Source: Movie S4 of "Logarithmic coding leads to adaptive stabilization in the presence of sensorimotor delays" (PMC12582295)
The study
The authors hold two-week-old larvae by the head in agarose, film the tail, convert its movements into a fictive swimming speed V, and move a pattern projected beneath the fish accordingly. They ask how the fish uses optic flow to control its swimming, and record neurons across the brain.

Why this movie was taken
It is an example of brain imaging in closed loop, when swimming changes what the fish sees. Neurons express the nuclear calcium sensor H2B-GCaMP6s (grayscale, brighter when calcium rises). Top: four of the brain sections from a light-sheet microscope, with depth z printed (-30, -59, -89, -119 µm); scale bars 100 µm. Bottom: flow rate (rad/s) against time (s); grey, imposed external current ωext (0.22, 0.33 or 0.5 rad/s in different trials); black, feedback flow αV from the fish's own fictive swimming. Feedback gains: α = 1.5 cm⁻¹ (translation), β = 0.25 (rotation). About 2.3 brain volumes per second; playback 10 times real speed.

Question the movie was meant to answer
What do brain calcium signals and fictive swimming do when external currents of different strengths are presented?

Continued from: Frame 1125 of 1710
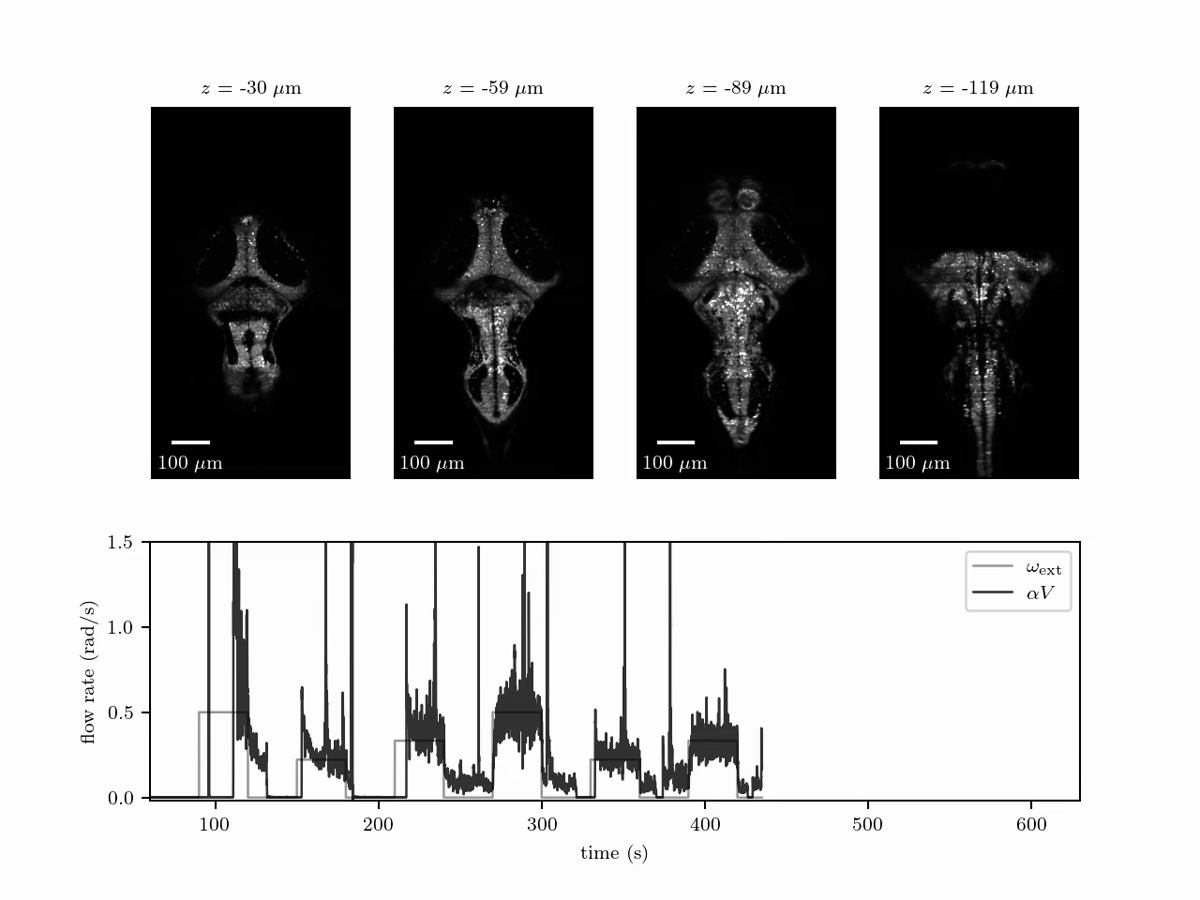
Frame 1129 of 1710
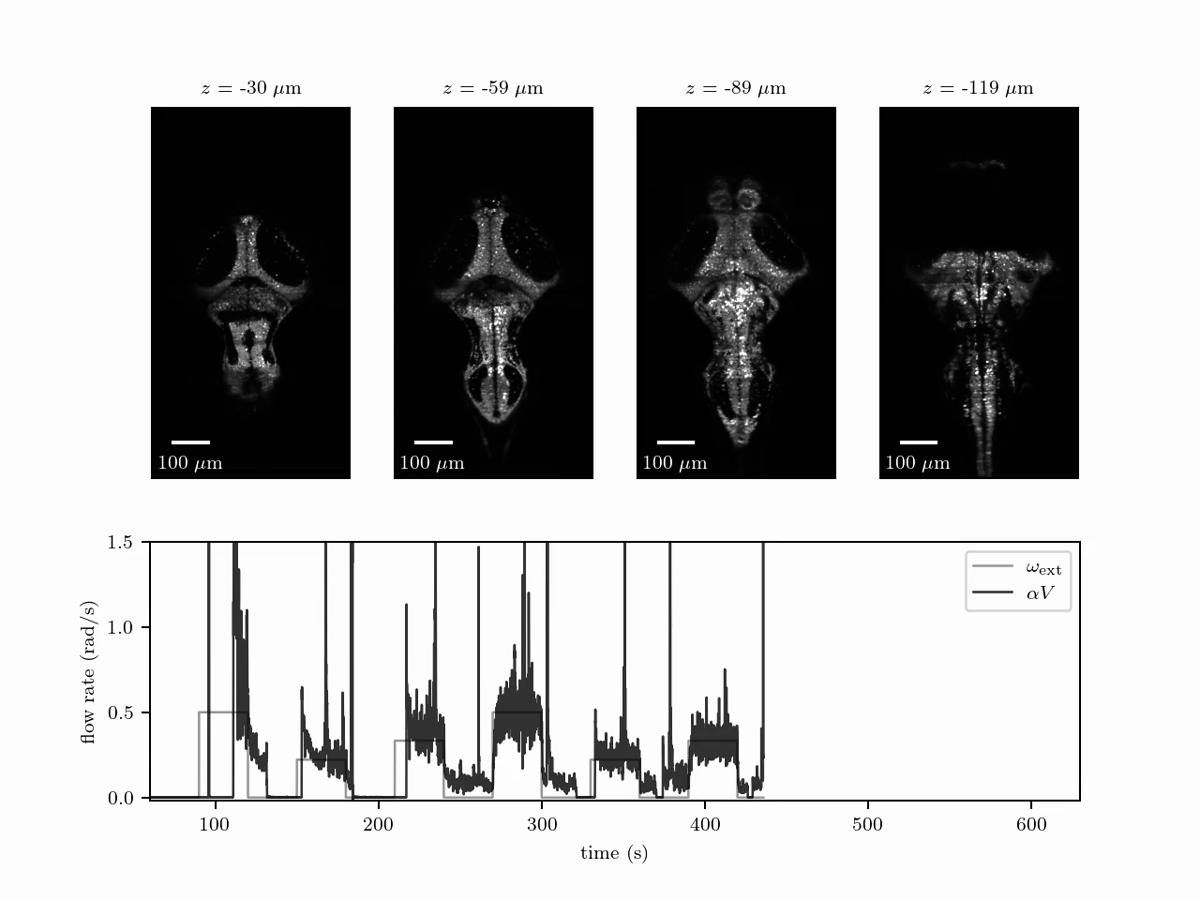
The fish's restarted swim now erupts into another vigorous burst: within about a second αV climbs from 0.4 rad/s past the plot limit, near 436 s. ωext has been zero since 420 s, so the movement corrects no imposed drift and is probably a separate motor command added to the slow drive. The swim that began in still surroundings near 374 s also led to a burst within seconds, so internally started swims may tend to escalate, though two cases are few. The 0.4 rad/s in the previous note was this burst's onset.

Hindbrain neurons beside the midline brighten mainly on one side at -59 µm and in the caudal columns at -119 µm, the same side as at 261 and 303 s, with further increases in midline cells at -89 µm. The -59 µm column had been active for about 10 s before the burst, so it probably expresses a standing left-right bias that this movement followed, rather than the movement alone. Tectal cells also start to brighten as the fish's speed sweeps the scene backward, while the forebrain changes little. The paired deep spots stay dim. Movement feedback overlaps with the hindbrain signals, and whether slow swimming survives is not yet visible.

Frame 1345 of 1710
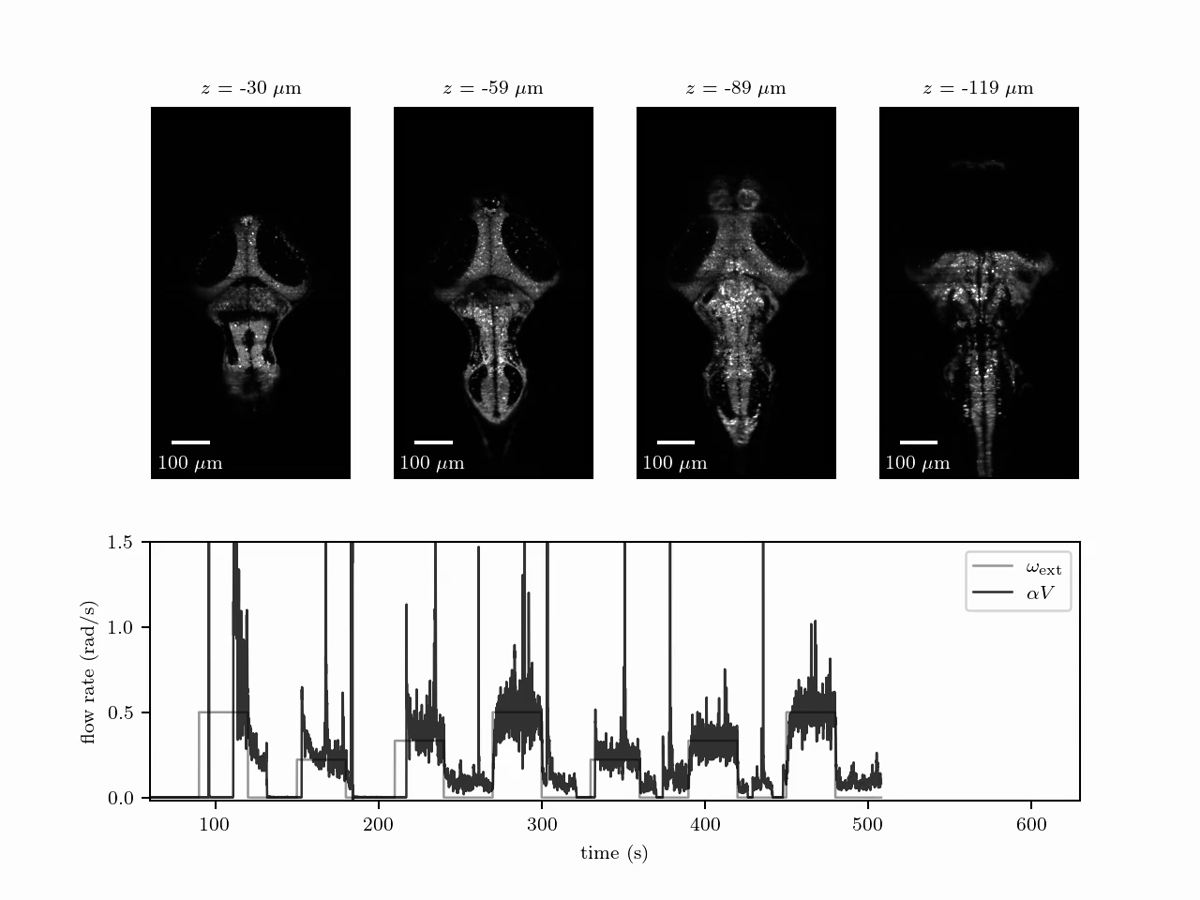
The slow swim survived the 436 s burst for a few seconds, then paused and restarted near 448 s, just before the 0.5 rad/s current returned at 450 s. The fish therefore met the current already swimming. αV climbed over several seconds without an initial overshoot and fluctuated around cancellation, with brief peaks near 1.0 around 465-468 s. This matches the second strong trial and supports drift setting the speed of an already active drive. After the 480 s offset, the fish slowed to about 0.1 within a few seconds and kept swimming to 508 s without a vigorous burst, so neither current offset nor prolonged self-generated backward flow reliably triggers one.

The one-sided hindbrain activity (-59 µm) fades after the burst but returns near 452 s, yields to the opposite side near 470 s and returns again near 486 s, all without off-scale bursts. The two sides therefore seem to alternate over tens of seconds, much like the turn-biasing anterior hindbrain of larval zebrafish (PMC4841782). An anterior hindbrain cluster on one side (-119 µm) brightens during the current and dims afterward, consistent with drift or motor drive. The midbrain-hindbrain midline group (-89 µm) stays low while drift is cancelled and rises after offset, when the scene moves only backward, so it probably responds to self-generated flow as well as to uncancelled forward drift.

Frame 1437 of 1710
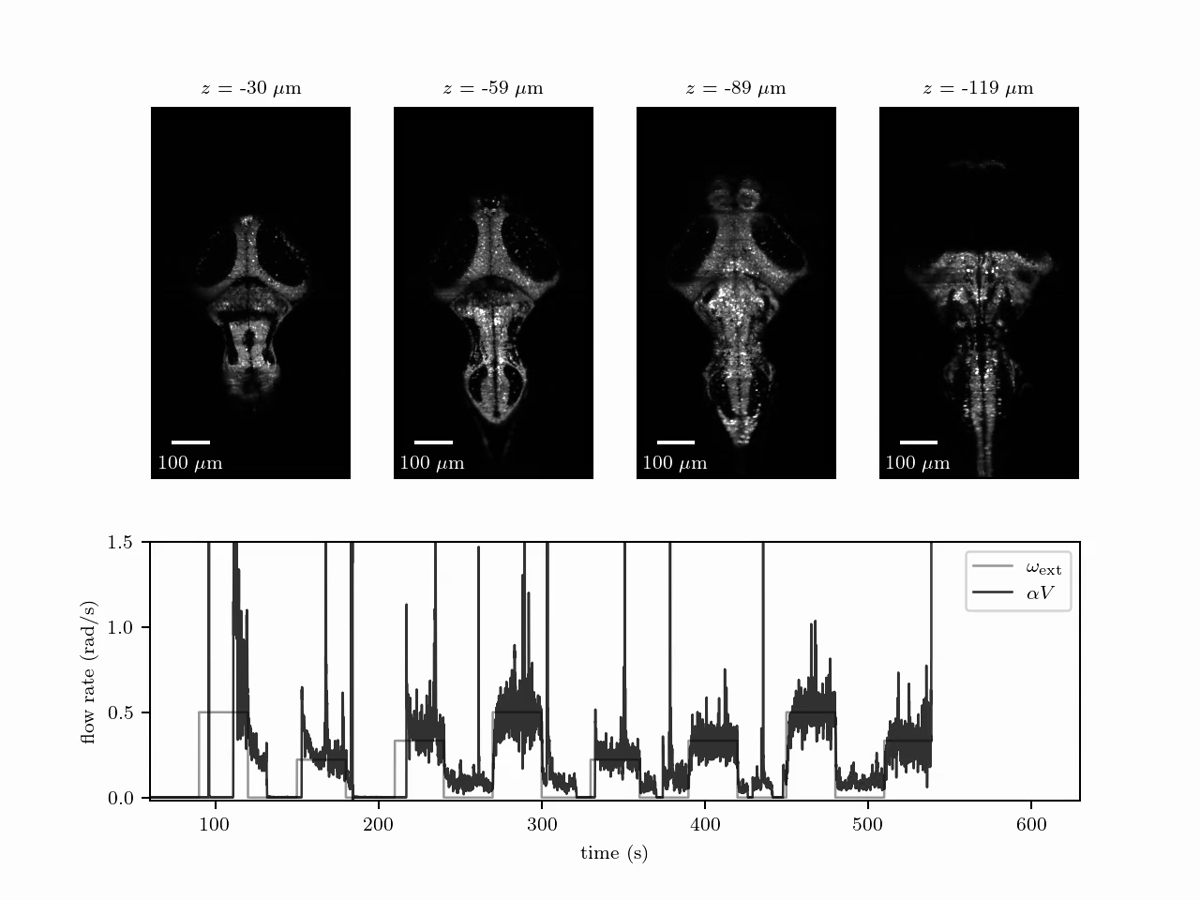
The fish again regulates an ongoing swim to match drift. Swimming at about 0.1 rad/s when the 0.33 current returns at 510 s, it climbs to cancellation within a few seconds without the 1.1 overshoot of its first, rest-started trial. αV then fluctuates around 0.33, briefly exceeding 0.6-0.7. All three trials at this strength settle at similar speeds, so current sets sustained speed reproducibly, whereas starting state shapes the approach.

Near 539 s, αV goes off scale while the current is still on, so current offset cannot have triggered this burst; it is probably another motor command added to regulated swimming.

The anterior hindbrain cluster (-119 µm) that brightened in the preceding strong trial does not change at this onset, so its link to drift is not reliable, and the midbrain-hindbrain midline group (-89 µm) falls to its lowest level while the drift is cancelled. Activity then builds before the burst: from about 535 s a column on one side of the anterior hindbrain midline (-59 µm) brightens and the paired deep spots (-119 µm) flash with a modest speed peak near 0.8, some 3 s ahead of the off-scale rise. The larger movement may thus be the escalation of a motor event already under way.

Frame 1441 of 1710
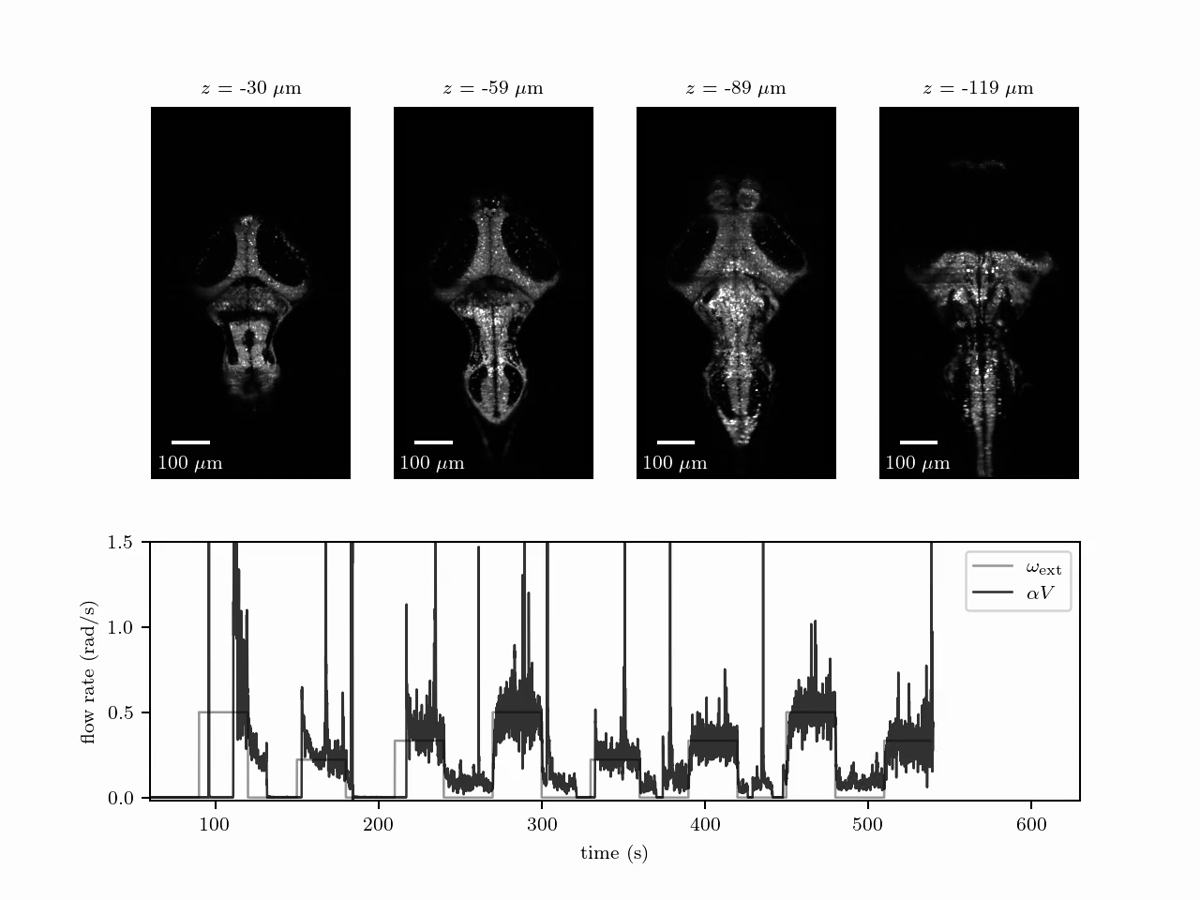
The fish's vigorous movement eases for the moment: αV drops from beyond the plot limit near 539 s to about 0.4 rad/s at 540 s, just as the 0.33 rad/s current is due to end. So short a dip cannot show whether the episode is over or whether regulated swimming has resumed.

Hindbrain neurons at the caudal end of the -89 µm section, midline cells near the midbrain-hindbrain border and the deep caudal columns (-119 µm) keep brightening, as expected if motor command continues or the slow nuclear sensor lags behind it, while tectal regions barely change so far. The one-sided column (-59 µm) that built up before the burst begins to fade and its counterpart rises, so the side in charge may be switching during the movement.

The paired deep spots (-119 µm) have largely faded. They flashed with the smaller speed peak near 536 s and were already declining when αV went off scale, and the surrounding tissue has not shifted, so tissue movement is an unlikely explanation. Their brief calcium signal seems linked to a particular movement, perhaps its abrupt onset, rather than to the largest speed.

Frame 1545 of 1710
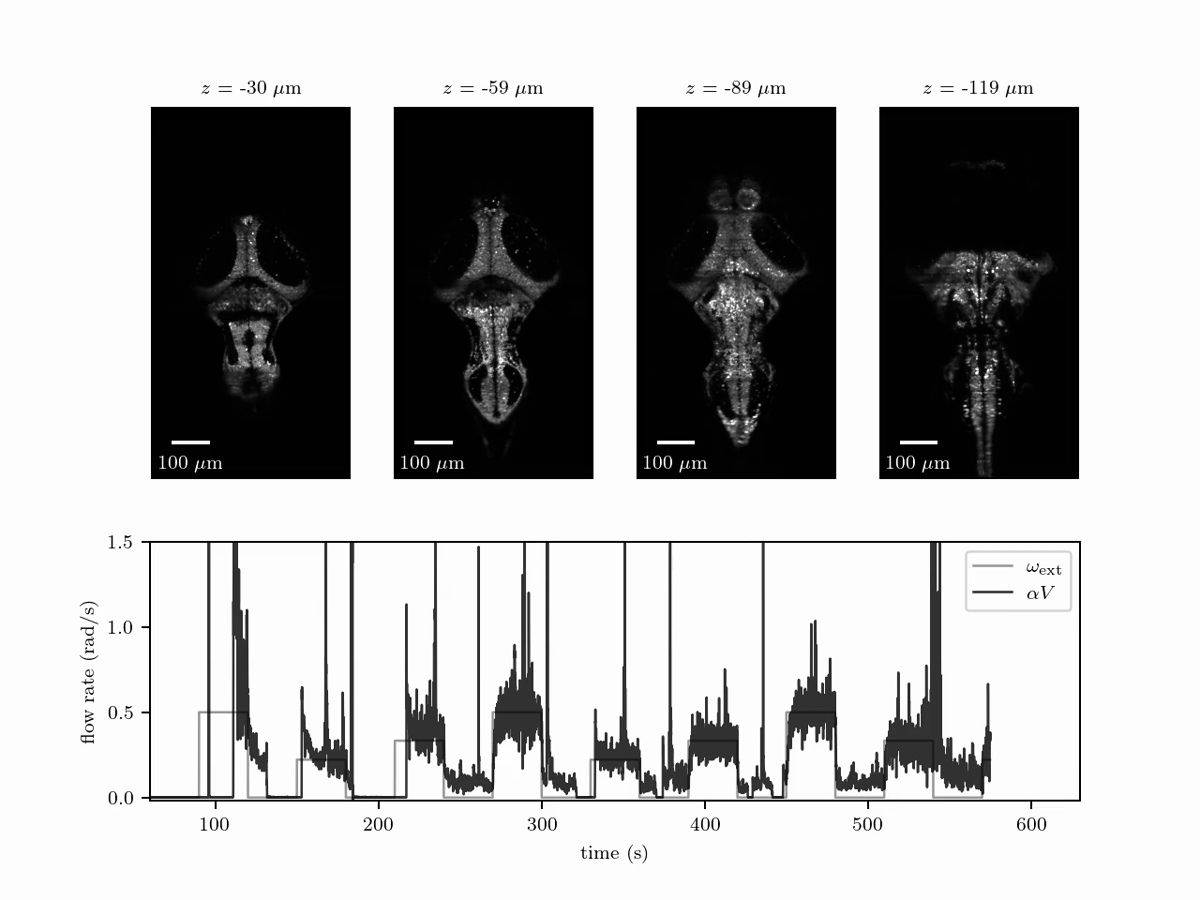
The fish makes a series of vigorous movements, then returns to slow swimming before the weak current begins. αV goes off scale repeatedly until about 544 s, spanning the 540 s offset, so loss of drift did not start the episode. αV then falls to roughly 0.3 rad/s and over about 5-10 s to 0.1-0.2, somewhat above the usual post-current speed. Residual arousal or motor drive may explain this slower decline.

Hindbrain neurons near the midbrain-hindbrain border (-89 µm) and an anterior hindbrain cluster on one side (-119 µm) brighten strongly through the cluster, then fade over tens of seconds while slow swimming continues, so their strongest activity belongs to vigorous movement or its feedback. Tectal cells and the lateral midbrain on both sides brighten from about 541 s, after the drift has ended, and fade with the bursts; they most likely see the rapid backward flow the fish creates.

When 0.22 returns at 570 s, the fish is still swimming at 0.1-0.2, dips to near zero for an instant and then accelerates, peaking near 0.67 at about 573 s. The lateral midbrain gives no onset response, consistent with little uncancelled drift. Overshoot can therefore occur without a preceding rest, or the peak may begin a separate movement.

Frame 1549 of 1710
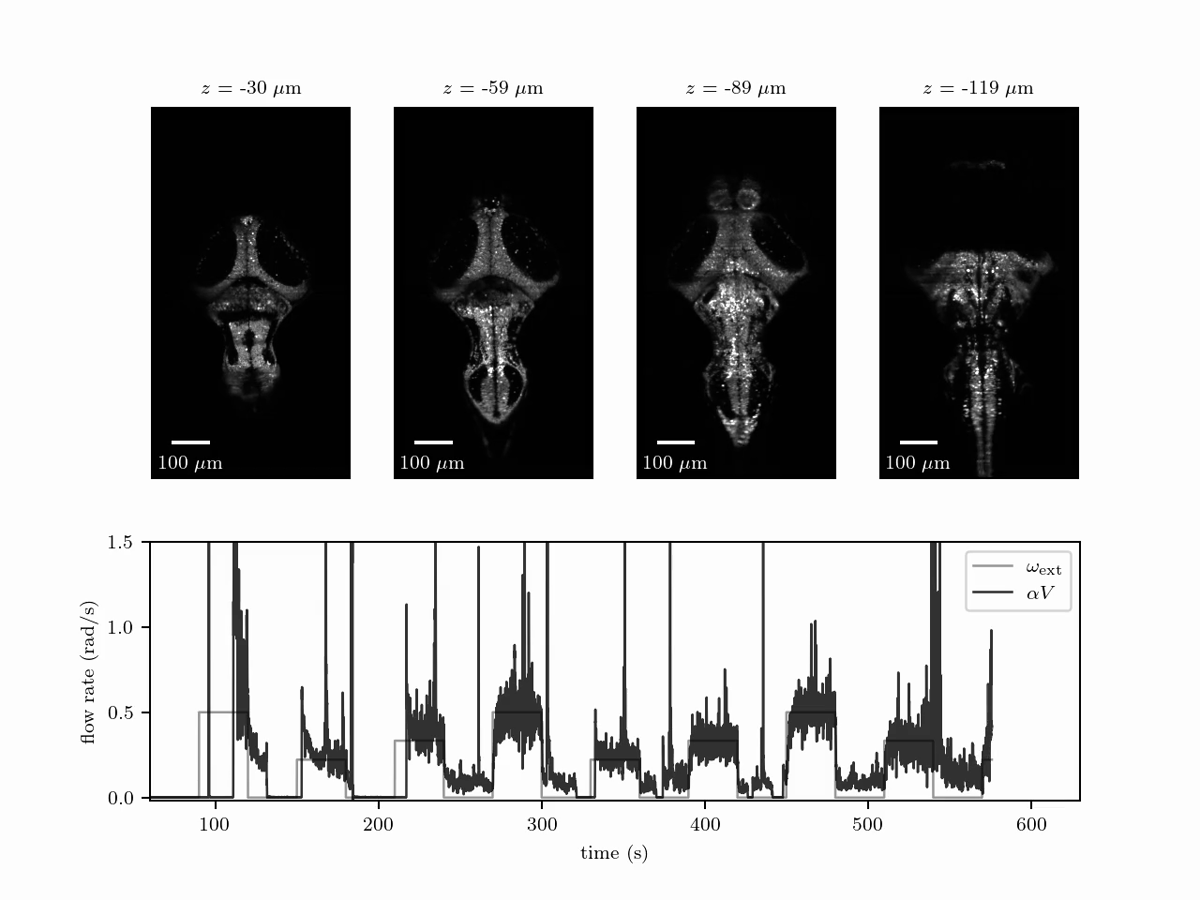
The fish accelerates further in the weak current instead of settling at the speed that cancels it. αV climbs to almost 1.0 rad/s around 576 s, over four times ωext, with rapid swings back to about 0.4. The scene should be moving backward, so drift correction alone does not explain this effort. The 0.67 peak about 3 s earlier was probably a lead-in to this movement rather than a simple overshoot, and the movement may not be over.

Hindbrain neurons respond in the same interval. A midline column at -89 µm brightens mainly on one side, as around 378 s, along with midline cells in the mid-hindbrain (-59 µm) and the deep caudal columns (-119 µm), which brighten about twice as strongly on that side, while forebrain and tectal regions barely change. The opposite -59 µm column, brighter a few seconds ago, is fading, so the lateral balance switches as the movement builds. This fits premotor recruitment, perhaps for an asymmetric movement, though movement feedback and reversed flow overlap with it.

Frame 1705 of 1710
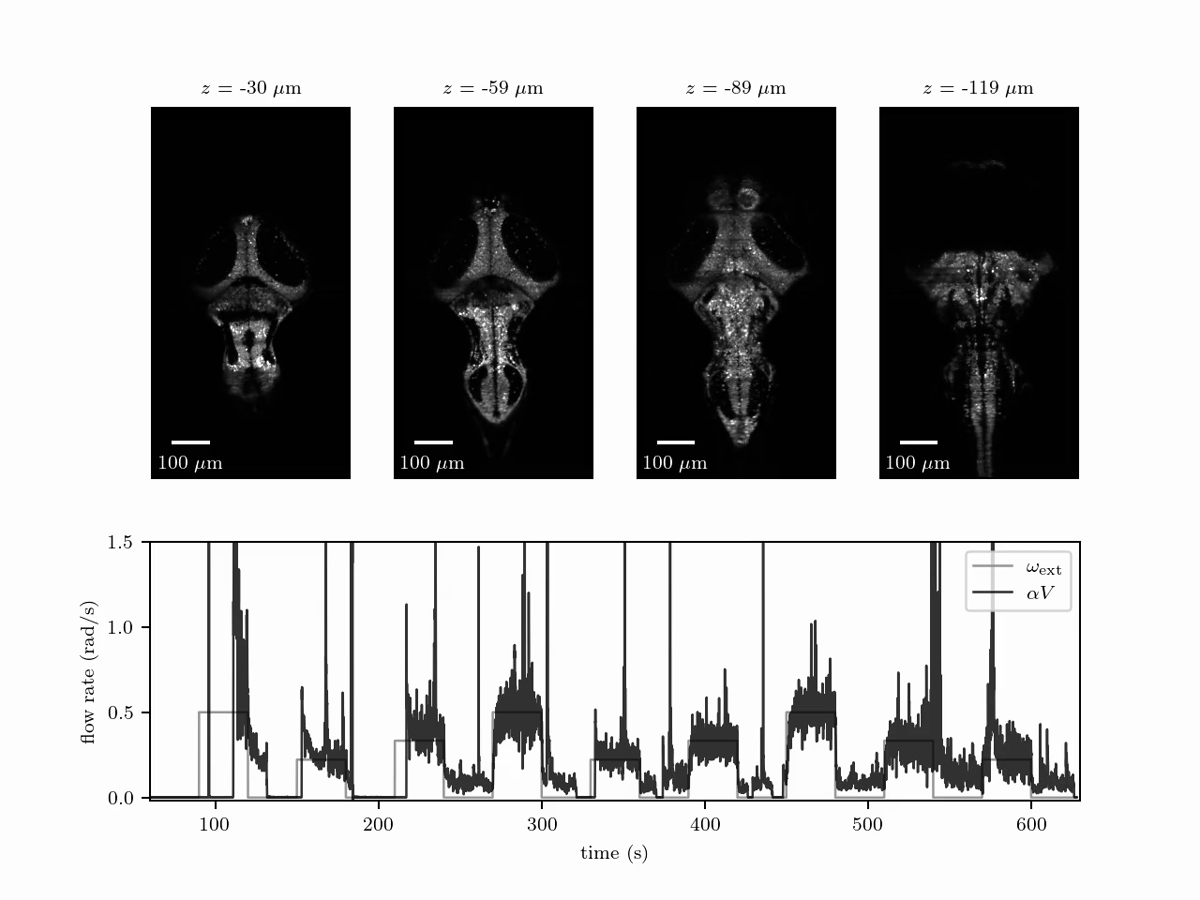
The fish completes its last weak-current swim, slows when the drift ends and finally stops. The acceleration near 576 s continued past the plot limit, then αV dropped to around 0.3 rad/s within several seconds and fluctuated near or slightly above 0.22, close to both earlier weak trials, so the slow drive survived. After the 600 s offset the fish slows within a few seconds to about 0.1, adds three brief accelerations (about 0.4 at 606 and 610 s, 0.3 at 621 s) and stops near 627 s. Current thus sets sustained speed repeatably, while a drift-independent drive maintains slow swimming for tens of seconds.

Hindbrain midline and caudal neurons (-89 and -119 µm) fade after the burst, and the deep caudal columns are dimmer still at the stop. The paired deep spots (-119 µm) flash at the modest 606 s acceleration, again showing that speed alone does not recruit them, and the -59 µm midline columns keep trading dominance from side to side.

Neurons in the posterior -30 µm section and lateral anterior hindbrain (-59 µm) stay near their swimming level until αV reaches zero and then brighten within a second or two, as in earlier pauses. With no imposed drift, this supports a rest- or termination-related signal. They follow the stop rather than lead it, so they more likely report rest than cause it, although the slow sensor could hide an earlier start.

